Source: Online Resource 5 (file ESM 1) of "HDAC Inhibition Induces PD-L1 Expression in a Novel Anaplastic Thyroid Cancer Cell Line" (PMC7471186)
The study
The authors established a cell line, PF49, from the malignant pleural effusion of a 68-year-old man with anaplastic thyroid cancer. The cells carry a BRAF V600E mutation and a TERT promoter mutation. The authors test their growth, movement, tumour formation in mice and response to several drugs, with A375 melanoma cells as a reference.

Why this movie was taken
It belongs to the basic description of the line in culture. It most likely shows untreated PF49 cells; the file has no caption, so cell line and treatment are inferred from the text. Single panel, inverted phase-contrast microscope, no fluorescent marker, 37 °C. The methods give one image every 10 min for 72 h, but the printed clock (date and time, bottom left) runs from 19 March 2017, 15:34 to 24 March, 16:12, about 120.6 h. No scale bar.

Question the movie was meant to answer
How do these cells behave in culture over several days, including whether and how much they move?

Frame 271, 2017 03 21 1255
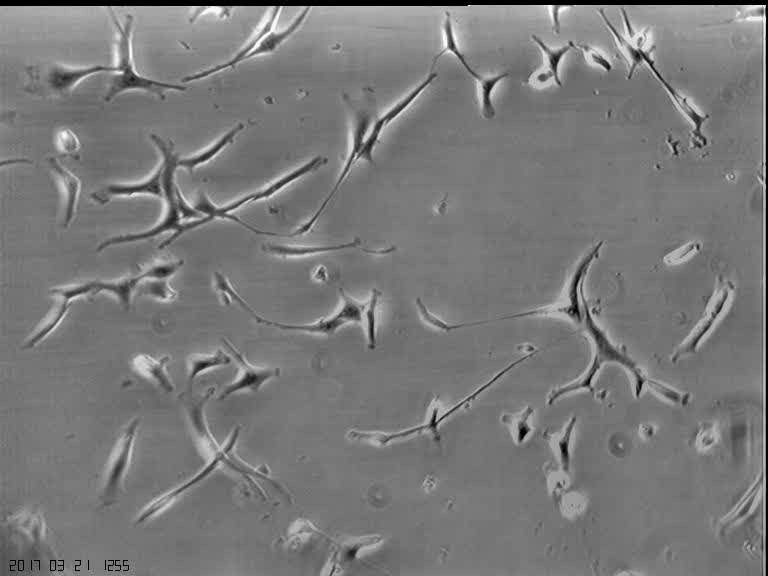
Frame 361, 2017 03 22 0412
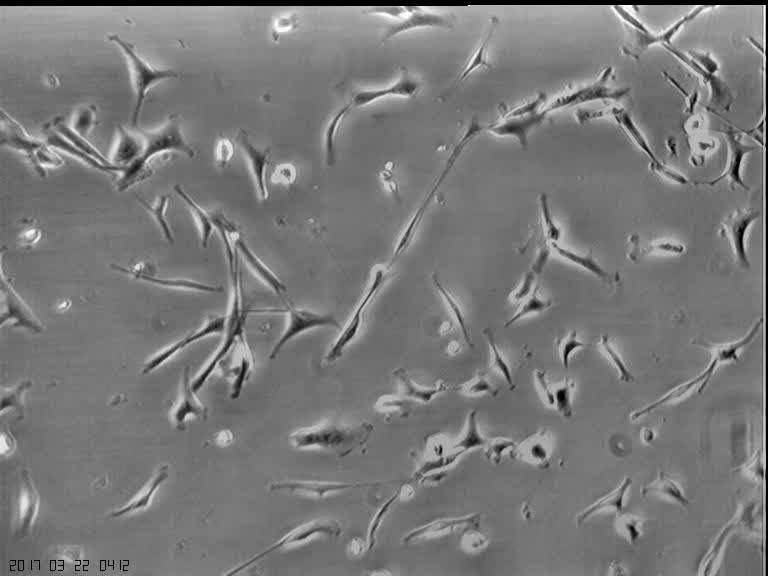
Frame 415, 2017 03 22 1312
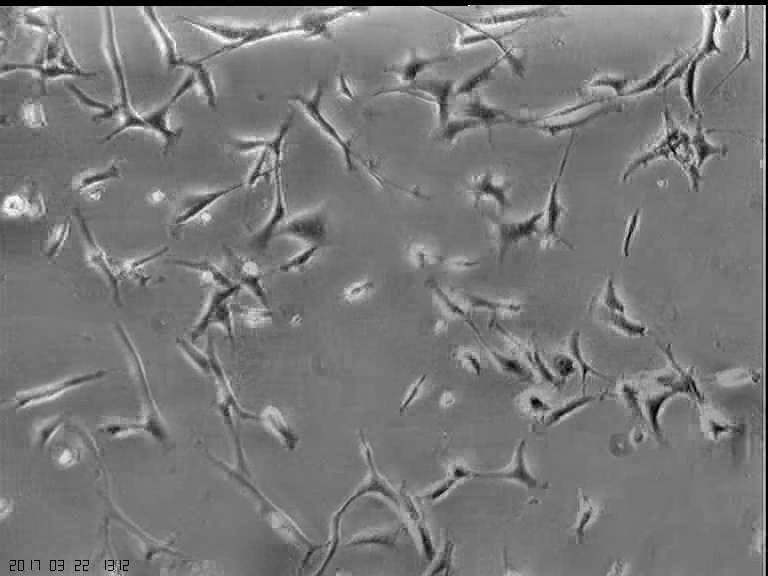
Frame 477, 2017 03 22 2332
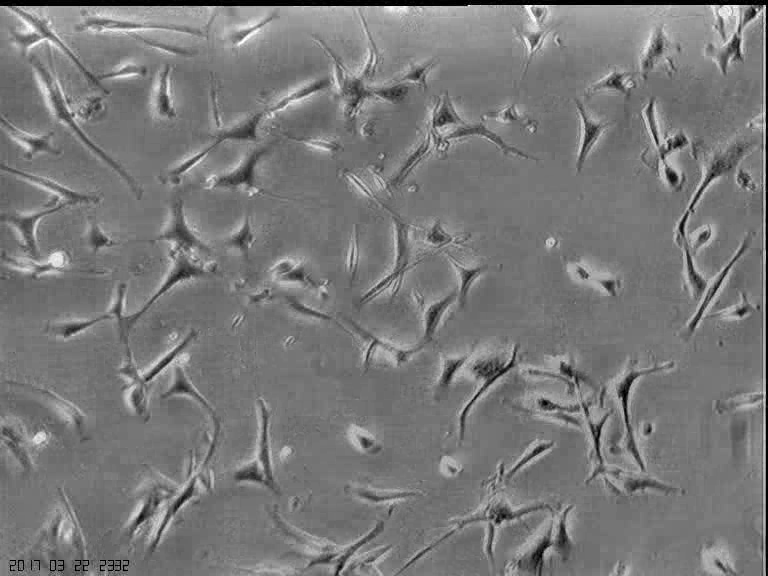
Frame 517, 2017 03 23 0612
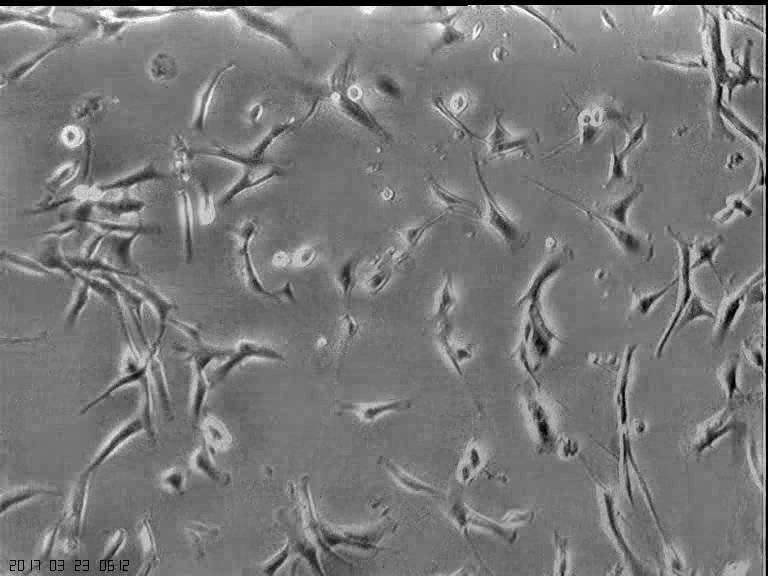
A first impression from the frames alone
Tumour cells repeatedly build and dissolve chains, loops and hubs while much of the surface is bare. Seen: cells join end to end into branched clusters (frames 268-271), a long chain (350-361), an open mid-field chain (593) and a loop around bare surface (651). Most dissolve within hours, and no sheet forms. Known: strong contact inhibition of locomotion would tend to disperse sparse cells, while strong cell adhesion would favour stable islands. These cells do neither. Inference: weak adhesion with traction and alignment, attraction through secreted factors or matrix, or mechanical sensing through the surface could produce a repeatedly remodelled network. It loosely resembles network formation on gels, but here the cells are presumably on ordinary culture plastic.

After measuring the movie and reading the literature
Tumour-cell "networks" look like mostly chance encounters
Spindle-shaped thyroid cancer cells line up into brief chains and the odd ring, but they meet no more often and stay together no longer than cells that cannot interact, which leaves only a mild, unexplained clumping.

What could not be tested comes first: one field in one well, no second movie, no way to tell daughters from strangers, and no molecular handle on adhesion. Mechanism is therefore untested.

The first reader saw PF49 cells repeatedly joining into chains, hubs and loops, and proposed adhesion, attraction or mechanical sensing. Four such structures can be followed, each for about 1-4 h, and the pattern of occupied ground loses most of its self-similarity in 1-2 h. No sheet forms.

Does this need interaction? The reader's own refutation was contact rate, contact lifetime and loop frequency no higher than for elongated cells that ignore each other. I built such cells from the movie by superposing mirrored, time-shifted copies and tracking everything together. Over nine runs real pairs met 1.03 (SD 0.10) times as often as pairs from different copies, 2,267 against 2,195 pooled encounters, and 46% against 47% of contacts lasted 2 h; 20 minutes of extra dwell would have given 56%. Loops are few, 8 in 65 area-matched frames, neither clearly above nor below the controls. Cells do not turn towards neighbours; within 70 px they turn slightly away.

Several measurements go the other way. Bare gaps are wider than in every control, even one where 60% of objects were snapped to neighbours. Component number suggests about 10-25% snapping, and at one density the largest cluster resembles 30-60%. A single-object overlay gives smaller clusters than the movie in 11 of 12 frames. Tips face other cells more than expected in both halves of the movie; about 12-17 of 40 audited hits were one cell cut in two, yet a smaller excess, 45% against 27-40%, survived joining fragments. A mild clumping or end-on preference is thus likely present; daughters, uneven plating and weak adhesion all remain possible.

I read the chains as mostly fast spindle cells meeting and passing, not a network built and remodelled. The source paper plots speed and notes spindle shape only; its figures show similar strings without comment, and its supplement names Online Resource 5 as untreated PF49. The nearest networks I opened form on or in gels and last (PMC12074657, PMC5698427). Work on attraction to elongated cells on plastic was not reachable, so even the mild clumping may be known. Labelled nuclei in several wells, with sister pairs scored separately, would settle it.

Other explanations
1. Weak end-to-end adhesion or preference for elongated neighbours. FOR: tip cones hold another body in 48% of 316 tips against 22-33% (frames 121-401), and 62% of 476 against 40-48% (401-721), flanks 26% against 20-29% and 48% against 34-49%; with fragments joined and isolated cells only, 45% of 480 against 27-40% in five controls, flank 34% against 25-34%; a thin tether holds about 5 h (frames 255-285); cells slide along one another in one chain. AGAINST: about 12-17 of 40 audited early hits looked like one cell cut in two (by eye; late hits unaudited); contacts neither longer nor more frequent. Probability 0.25.
2. Secreted attractant. AGAINST: cells do not turn to the nearest neighbour: mean cosine -0.14 (SE 0.03) at 30-50 px against 0.00 to 0.08, -0.05 (0.03) at 50-70 px against 0.04 to 0.10, and within controls at 70-160 px. The small turn away could be steric, contact inhibition or peak-splitting, so simple non-interaction is not exact either. Probability 0.03.
3. Preferred tracks or deposited matrix. FOR: residual mask correlation 0.024-0.044 at 12 h against about 0. AGAINST: static debris would do the same. Probability 0.05.
4. Traction through the substrate: untested; 24-well plates, no gel mentioned. Probability 0.02.

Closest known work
Nearest opened: PMC12074657 (passages): endothelial cells on Matrigel form a fully connected network with many lacunae within about 6 h, which then coarsens; a cell-elongation model fits best. Same: elongated cells, bare gaps. Differs: gel, lasting network, many lacunae; PF49 patterns turn over in hours with few loops. PMC5698427 (passages): cancer cells form networks in dense 3D collagen over a week; matrix-dependent and lasting. PMC6779758 (passages): endothelial sprouting in fibrin gels; its references list Szabo et al. 2008, "Multicellular sprouting in vitro". That paper and a 2007 one on attraction to elongated structures are leads from memory, not returned by search, not opened. PMC6594931: abstract only. PMC7471186: source, opened in passages. Left as new: at most the mild clumping in one field.

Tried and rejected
First mask caught shading and was replaced. First superposed contact test gave more within-copy than cross-copy encounters (75-107 against 29-61), but dropping mixed-label tracks removed cross meetings; redone with labels fixed before contact, the difference vanished. First superposition run overshot the area, favouring the null; repeated with closer area matching (last bin still 0.110 real against 0.112-0.117). Relocating the real clusters as units left their arrangement near chance in most frames, but largest cluster stayed high at 401 (z 7.6) and void tails at 593 (z 3.8). Not run: tests separating daughters from strangers, or uneven plating. Limits: short tracks (median 12 steps of 20 min), contacts tested only to frame 371, bases may already carry clustering, superposed cells may overlap.

